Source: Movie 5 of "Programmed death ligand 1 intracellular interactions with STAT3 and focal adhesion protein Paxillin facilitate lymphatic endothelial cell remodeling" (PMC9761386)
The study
The authors ask whether a three-residue motif (TSS) in the cytoplasmic tail of PD-L1 affects lymphatic endothelial cells. They use the mouse endothelial line SVEC4-10, stably expressing GFP-tagged PD-L1, either wild type or with the motif changed to AAA (Pdl1 CyMt), and scratch monolayers with or without inflammatory cytokines.

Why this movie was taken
It is one of eight live films of F-actin after scratching. Movies 5 and 6 are the TNFα pair; from the listing order, this one is probably wild-type Pdl1, but no label in the frames confirms the genotype. A confluent monolayer was scratched with a pipette tip, then given medium with treatment and the live F-actin probe SiR-actin (100 nM). Single panel, greyscale, Cy5 channel, 10× objective: brighter means more probe signal. The scratch runs vertically down the middle. The bright round objects are not identified by the paper. One image every 10 min; some video frames are repeats. No clock or scale bar; the start time after scratching is unclear.

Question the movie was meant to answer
How do the cells and their F-actin behave around the scratch over time in TNFα?

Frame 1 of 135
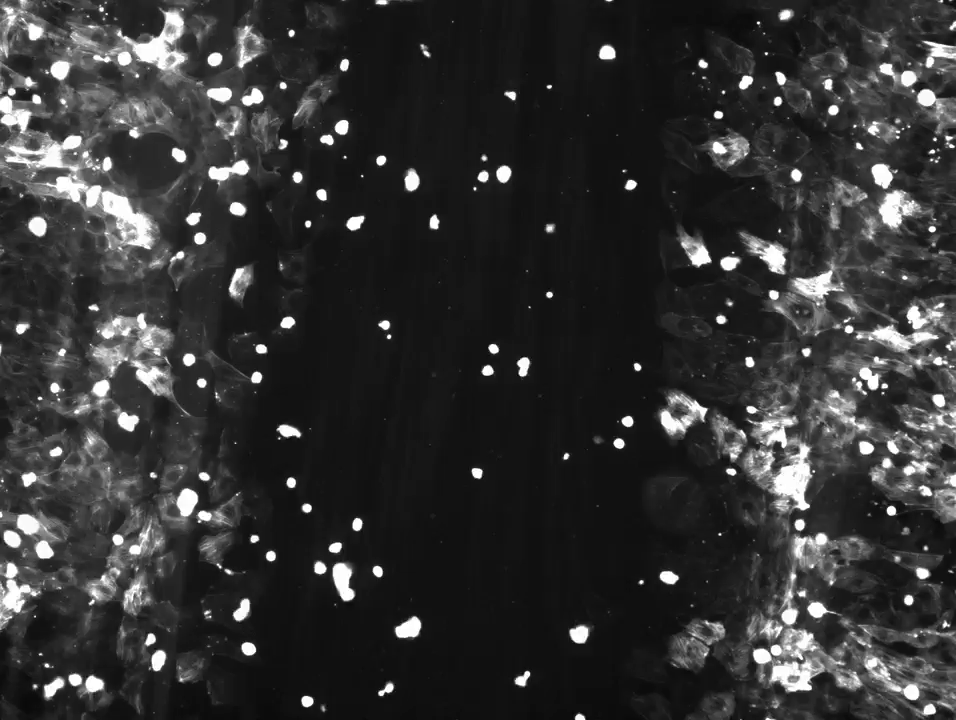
This is a wounded sheet of mouse endothelial cells (SVEC4-10). In an intact sheet, cell junctions and cortical actin hold neighbours together. A scratch gives the edge cells free space, and in other endothelia they respond by polymerising branched actin into lamellipodia, gripping the substrate and pulling with actomyosin bundles while followers move up behind. TNFα is known elsewhere to promote stress fibres and loosen junctions. The experiment asks whether PD-L1's cytoplasmic TSS motif alters this response; PD-L1 itself is not visible in this channel, and the genotype here is probably wild type.

The wound is still open: no spread cells occupy its centre, and both margins are ragged. Edge cells show few clear broad lamellipodia, so organised advance is not yet evident. Many cells along the margins and behind them carry parallel actin bundles, probably stress fibres, while some flattened cells nearest the gap are barely labelled. Because SiR-actin must enter living cells, this contrast may reflect uneven probe uptake or cell damage as well as real differences in F-actin. On one side, elongated cells behind the edge already lie roughly across the wound axis. The intensely labelled round bodies in the gap and over the sheet may be detached, rounded or dying cells, but a single frame cannot identify them.

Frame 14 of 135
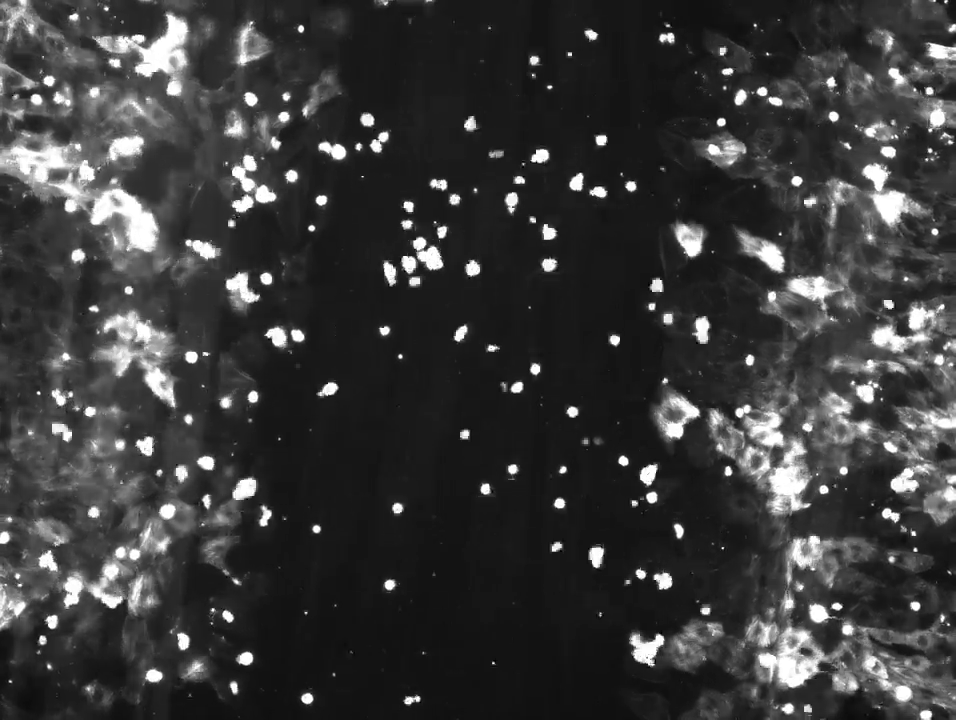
The endothelial sheet has not yet begun to close its wound. Both margins hold nearly the same positions, and the same actin-bundled edge cells remain anchored without building a broad, sustained lamellipodial front. This interval is at most about two hours, so the cells may still be in the lag before migration. TNFα-driven contractility could prolong that lag, but this movie alone cannot show it.

A few margin cells do change shape: on the side with the elongated cells, one edge cell becomes shorter and broader, which could be early contraction or re-spreading. Behind the opposite edge, the outline of a rounded hole in the sheet becomes less distinct, though the softer image there makes real closure uncertain.

Most of the round bodies relocate between frames, and some gather into a loose group over the gap, while a few stay put. None spreads or extends protrusions, so they are probably floating or weakly attached cells or debris carried by the medium, not migrants closing the wound.

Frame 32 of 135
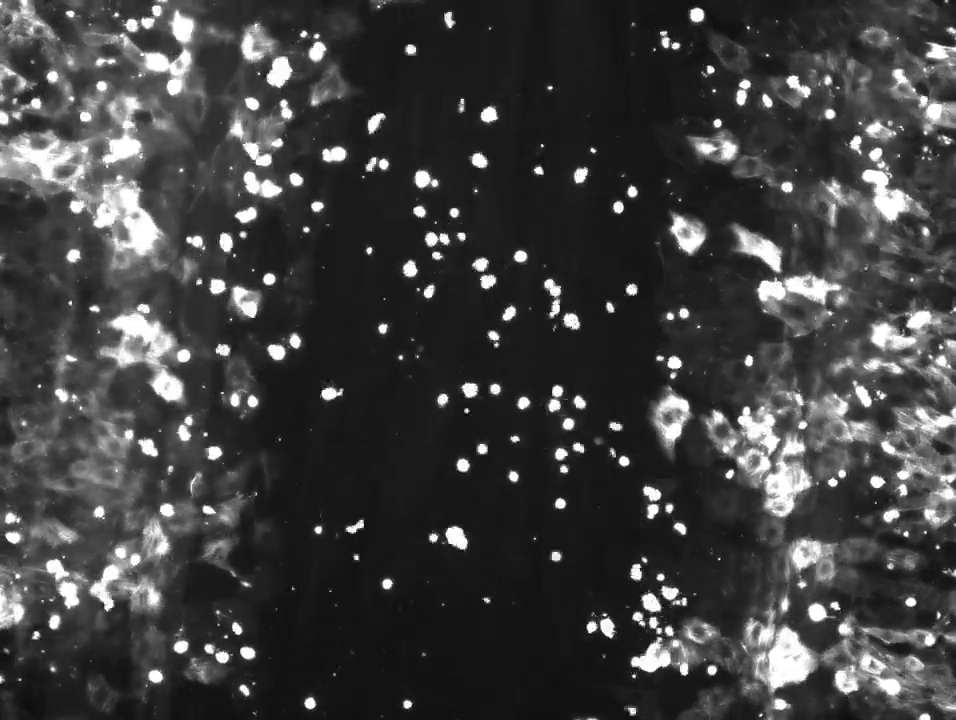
The endothelial sheet is repairing inside while its wound stays open. The rounded hole that lay behind one margin keeps shrinking and loses more than half of its remaining dark area in about 2.3 hours, while another dark patch nearby stays dark. Neighbouring cells therefore probably spread into it; general brightening of the probe would have affected both places.

The margins barely move by about 4.2 hours, so a simple start-up lag becomes less convincing. In other endothelial scratch assays, edge cells often begin advancing within this time. One edge cell on the side of the filled hole does turn: its body was drawn out along the wound, and now it is flatter and angular, with one short point reaching into the gap, as expected when a cell starts to polarise. On the opposite margin, an anchored cell tapers into a tail along the wound edge rather than into the gap. Protrusion and contraction continue, but neighbours do not share a direction. TNFα could contribute, but this movie alone cannot test it.

Small round bodies gather beside the opposite margin; shedding or fragmentation of dying cells could supply them, but so could drift. Bodies over the gap keep regrouping without spreading, supporting passive movement.

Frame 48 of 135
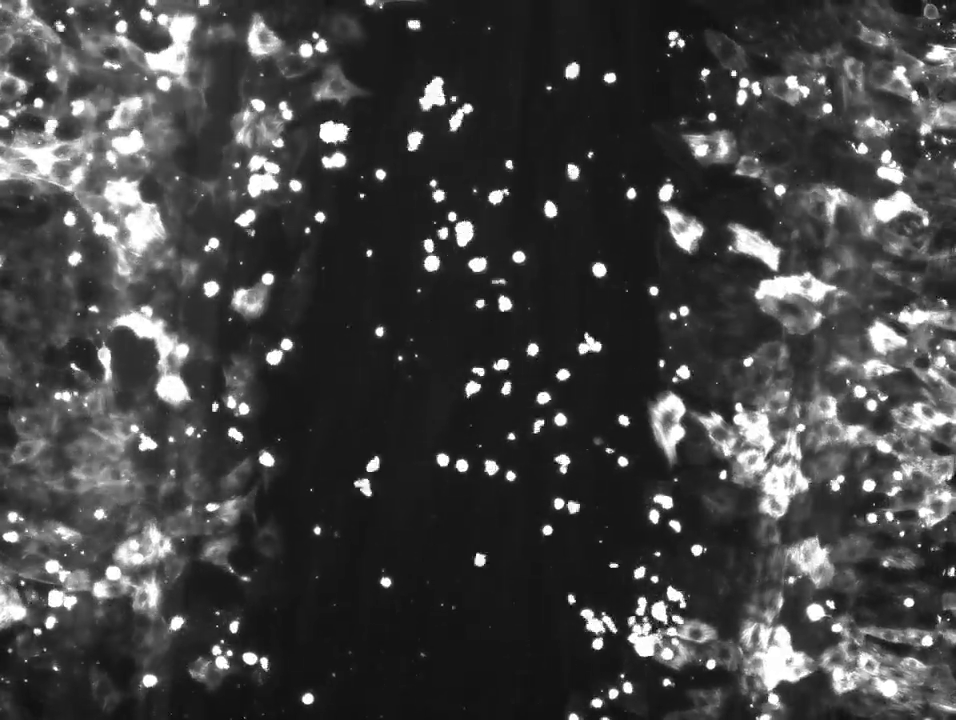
The endothelial sheet parts abruptly behind the margin where one cell had pointed into the wound. A cluster of strongly labelled cells separates between two successive images, so within 10 minutes at about 5 hours, next to a dark patch already present. The cells recoil into a thick, intensely labelled arc on one side and a thin strand on the other, leaving a rounded, weakly labelled space that keeps much the same size.

This speed suggests sudden release of tension when a junction or a grip on the substrate fails. The space is evenly and faintly labelled, brighter than the wound floor, and holds a faint disc like a nucleus, so a thin, weakly labelled cell probably lies in it. Beyond the strand, a neighbour breaks into fragments and a second, much darker gap opens, almost as dark as the wound floor, which fits a dying cell leaving bare substrate. In other endothelia TNFα causes stress fibres and gaps between cells [PMC12454053], and it may contribute here.

On the opposite margin, several edge cells look flatter or more drawn out, with clearer bundles, consistent with stress-fibre tension. On the near margin, the pointed edge cell extends its point farther into the gap. The wound still has no shared lamellipodial front.

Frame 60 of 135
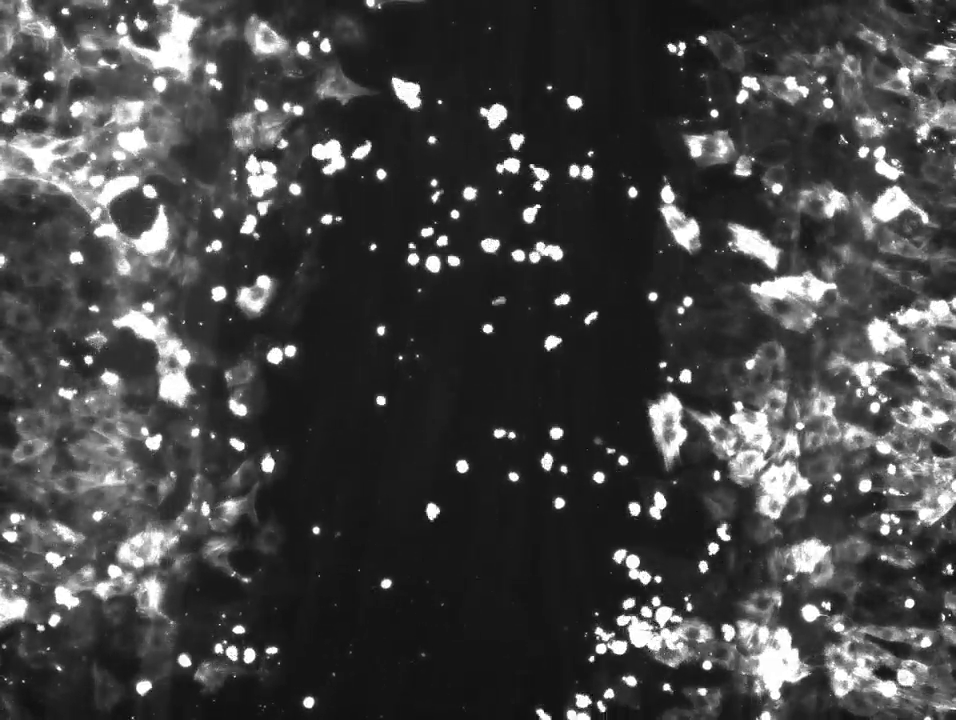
The endothelial sheet opens another space inside itself, and its wound is still open. At about 7.7 hours a second, strongly labelled cluster near the first hole parts within 10 minutes around a small opening, with a round body inside. Over about another 20 minutes the opening widens to cell size and keeps a thick, F-actin-rich crescent along its rim. As before, a failed junction or adhesion giving way under tension fits this speed, though a cell lifting out remains possible.

Beside the first hole, the darker gap left by the fragmenting cell widens, and the thin strand between them thins and breaks within about an hour. The first hole keeps its faint, even label and a sharp border against the darker gap, as expected of a thin cell edge facing bare substrate. By the end, surrounding signal is encroaching on the dark gap, so neighbours have probably begun to cover it.

At the opposite margin, one edge cell narrows and its neighbour becomes more compact, but neither advances. On the near margin, the polarised edge cell keeps its point about one cell width out into the wound without drawing neighbours along. Contraction without a shared forward direction remains the better reading after about 1.7 more hours.

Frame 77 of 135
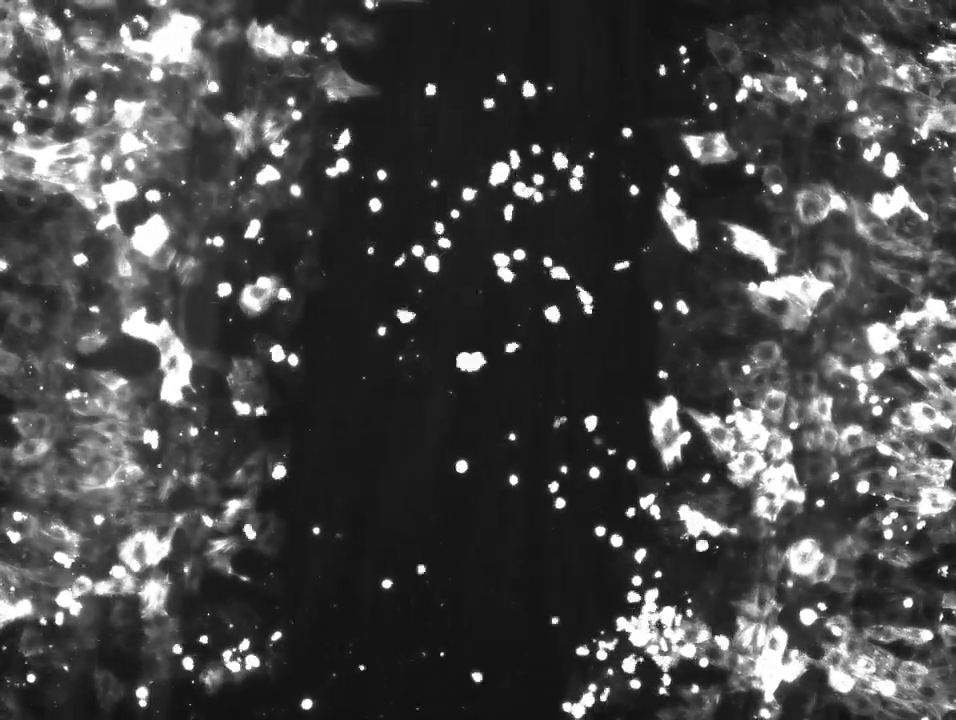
The endothelial sheet repairs its spaces slowly and unevenly, while the wound stays open. The second hole narrows to less than half its area over about two hours but does not close, as its F-actin-rich crescent thickens into a compact body that occupies part of the opening. The first hole shrinks by about a quarter, and the darker gap beside it steadily gains signal. Gradual change over hours fits neighbours spreading or rim cells shifting better than a bubble, although no protrusion or purse-string is resolved.

On the opposite side, a round body lodges just behind the margin and stays. Over about two hours it enlarges and grows spiky projections into its surroundings. It is probably a living cell attaching and spreading, though added fragments could also enlarge it; not every round body is inert debris. Another body only drifts over the polarised edge cell and leaves.

A few cells behind the opposite edge become clearer rings, consistent with rounding around a cortical actin shell. The bundled edge cells barely move, but a faint, thin fringe beside one begins to creep forward, and a thin process starts to point into the gap.

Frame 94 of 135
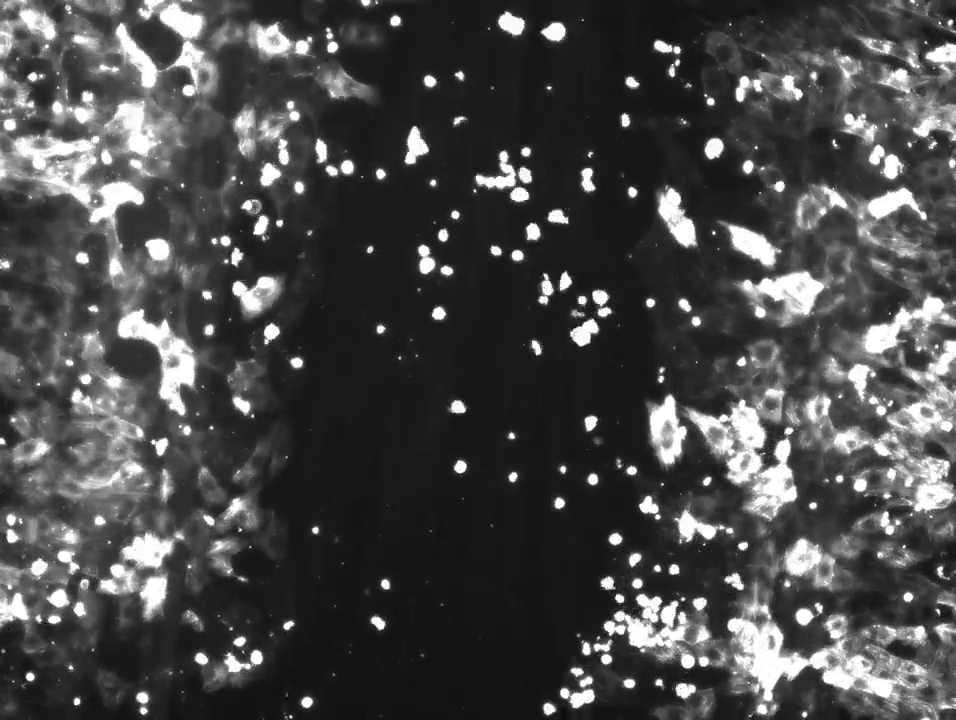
The endothelial sheet loosens again. The second hole, which had narrowed, widens about fourfold in two quick steps as its strongly labelled rim cell shrinks away and rounds into a compact body. Its remaining border is then fainter. At the end, a third rounded hole opens to full size within 10 minutes farther along the same side, in a strongly labelled cluster that splits into two F-actin-rich arms. Repeated sudden opening fits bright, contracted cells losing their hold on neighbours or substrate; TNFα could contribute. The first hole meanwhile keeps shrinking gradually.

On the opposite margin, a flat, bundled edge cell shortens, then rounds up between two successive images and stays round for about 80 minutes. Rounding for mitosis, detachment or early death could all begin this way, and no daughters are visible yet.

Nearby, weakly labelled protrusions do advance: the faint fringe pushes a short triangular tip into the gap, and the thin process above it lengthens. These are slow, local advances, well under one cell width in about 2.3 hours, while the bundled neighbours stay in place and clumps over the wound keep regrouping.

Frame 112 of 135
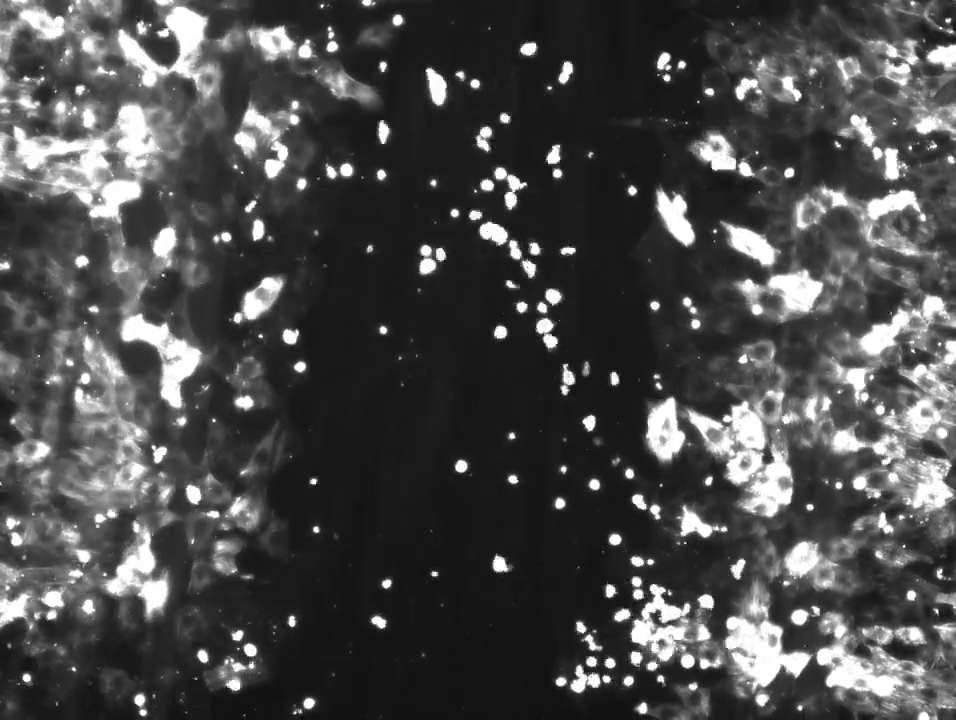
The endothelial sheet keeps all three internal holes open while its wound also remains open. The first hole, still cupped by its F-actin-rich arc, loses about a third of its area over about 2.3 hours; the second shrinks only slightly. Slow narrowing fits gradual spreading or rim contraction and argues against bubbles. The third keeps its two thick arms, with a round body lying partly over it. Late on, a new dark space opens between the first two holes, bordered by weakly labelled cells, so loss and repair go on side by side.

On the opposite margin, the rounded edge cell becomes two-lobed, then flattens into an angular shape with a darker, probably nuclear, centre. Re-spreading shows that it was alive. Two lobes followed by spreading would suit a division, but two separate daughters are not resolved, so rounding and re-attachment of one cell also fits.

The thin process close to it continues to lengthen into the gap, whereas the faint fringe beside the anchored neighbour stops advancing. Edge cells can therefore still protrude singly, but the bundled cells do not follow.

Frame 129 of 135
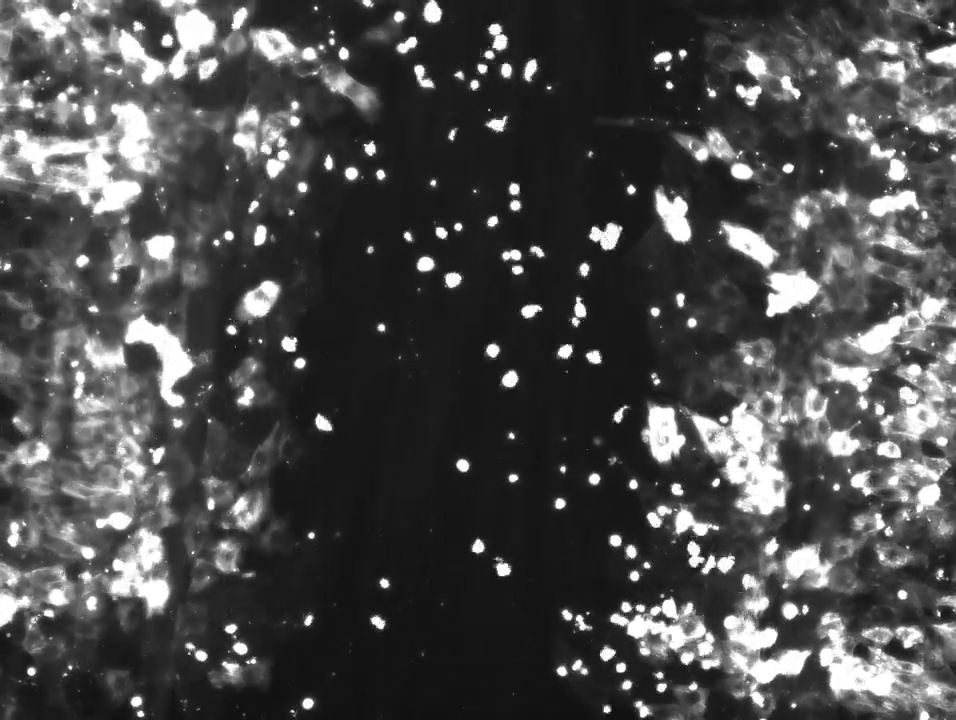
The endothelial sheet loses another cell from its fabric, and neither its internal holes nor its wound closes. Beside the third hole, a ring-shaped cell with a dark, probably nuclear, centre collapses within 10 minutes into a compact body, and a dark space opens where it lay. Sudden loss of adhesion or death would explain this. The third hole keeps both F-actin-rich arms while round bodies lie over it. The first hole shrinks by a further two-fifths or so, and the cell cupping it smooths from a branched outline into a crescent; the second narrows more slowly. Local repair therefore continues, but over hours.

On the opposite margin, a flattened cell with a dark centre condenses within about 20 minutes and then becomes a dense angular body beside its strongly labelled neighbour, consistent with retraction. The edge cell that had rounded and re-spread now stretches into a spindle pointing toward the gap. The thin process near it lengthens further and then stops, about one cell length beyond the early margin. The other bundled cells hold position. After about 17 hours, a start-up lag alone is an unlikely explanation: single cells protrude, but without coordinated forward migration.

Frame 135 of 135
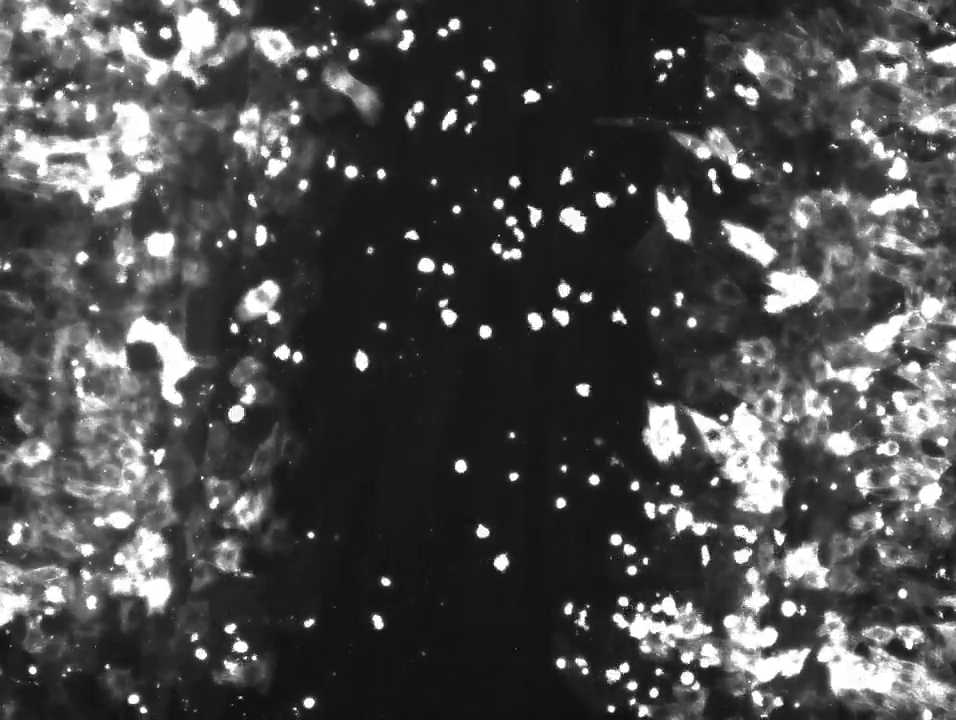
The endothelial sheet ends the movie with its wound open and little further change. Over about 50 minutes, the bundled edge cells keep their places, and neither the thin process in the gap nor the faint lamella-like fringe advances, so cells can hold protrusions without turning them into collective movement.

Within the sheet, the crescent-shaped cell still cups the small remainder of the first hole, more than 12 hours after the sheet parted there. The second and third holes also persist, the third with a round body over it. The cell that had collapsed beside the third hole loses its compact shape and now appears as separate bright pieces, which fits fragmentation or partial re-attachment, and the space it left stays dark.

Bodies over the gap keep regrouping without spreading, while a few stay fixed, probably stuck to the substrate. Across about 18 hours the two margins crept inward enough to narrow the gap by a fifth at most, and part of that is dim edge cells growing brighter. Local tension, opening and slow repair outlasted any coordinated closure; attributing that to TNFα or PD-L1's motif requires matched comparisons.

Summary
Closing a scratch requires edge cells to polarise, extend lamellipodia, grip the substrate and pull followers along. Over about 18 hours in TNFα (109 distinct images at 10-minute intervals), this endothelial sheet managed only a little of this: the gap narrowed by a fifth at most, and bundled edge cells mostly held their places. Inside the sheet, a hole present at the start largely filled by about 4 hours (frame 32). Strongly labelled clusters on the same side then parted abruptly, each within 10 minutes, at about 5.3 hours (by frame 41), 7.7 hours (frame 58) and 12.5 hours (frame 94). These three holes never closed. The first shrank steadily to about a fifth of its early size; the second narrowed, widened again (frames 84–92), then slowly shrank; the third stayed open. A darker gap beside the first, left by a fragmenting cell, filled over several hours. This fits tension pulling on weak junctions or adhesions, followed by slow, partial repair. On the opposite margin, one edge cell rounded, became two-lobed, then re-spread (frames 84–120). A few single cells did protrude into the wound without drawing neighbours along. Most round bodies drifted, but one lodged behind the margin and grew spiky projections (frames 63–77).

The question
Partly answered. In TNFα, F-actin forms parallel bundles in anchored edge cells and thick rims around internal holes, while a broad lamellipodial front never appears. Cells change shape individually but do not migrate together: frames 1, 32, 77, 112 and 135 show the open wound. Holes and rims appear in frames 48, 60, 94 and 129; protrusions in frames 48, 94, 112 and 135. In Movie 1 of the same series (probably untreated, from the listing order), the gap narrows by more than half under live F-actin imaging; in Movie 6, the other TNFα film, it also stays wide. That fits slower closure in TNFα, but these are single fields with different starting gaps, and genotype is unlabelled, so neither TNFα nor the PD-L1 motif can be named as the cause. The probe brightens steadily, so part of the apparent narrowing is dim edge cells becoming visible.

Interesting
1. Holes that open in minutes and shrink over hours. The first is evenly and faintly labelled, brighter than the wound floor and sharply bordered against a truly dark gap beside it, so a thin, weakly labelled cell probably lies within it. Bright cells may have recoiled and exposed dim ones. Persistence for up to 12 hours and slow shrinkage argue against bubbles. Confidence: moderate. In other endothelia TNFα drives cycles of gap opening and lamellipodial resealing [PMC12454053]. Test: image VE-cadherin and a membrane marker with phase contrast, with and without ROCK inhibition.

2. Strongly and weakly labelled cells lie side by side. Bright cells may carry more F-actin, or retain more probe, and it is mainly they that recoil. SiR-actin, a jasplakinolide-based ligand, slowed HeLa wound closure at 500 nM, five times the dose here [PMC12684325], so it could hinder the brightest cells; the better closure in Movie 1 argues against a complete block. The difference is clear; its cause is uncertain. Test: add an efflux-pump inhibitor, compare fixed phalloidin staining, and measure closure without probe.

3. Single protrusions without followers. A polarised edge cell reached about a cell width into the gap by frame 60. On the other margin, a thin process lengthened by about a cell length between frames 60 and 124, and a faint fringe crept forward until about frame 94; both then stopped while bundled neighbours stayed put. Strong adhesions or contraction in those neighbours may hold the sheet back. Confidence: moderate. Test: image paxillin and a membrane marker at higher magnification, and activate Rac locally.

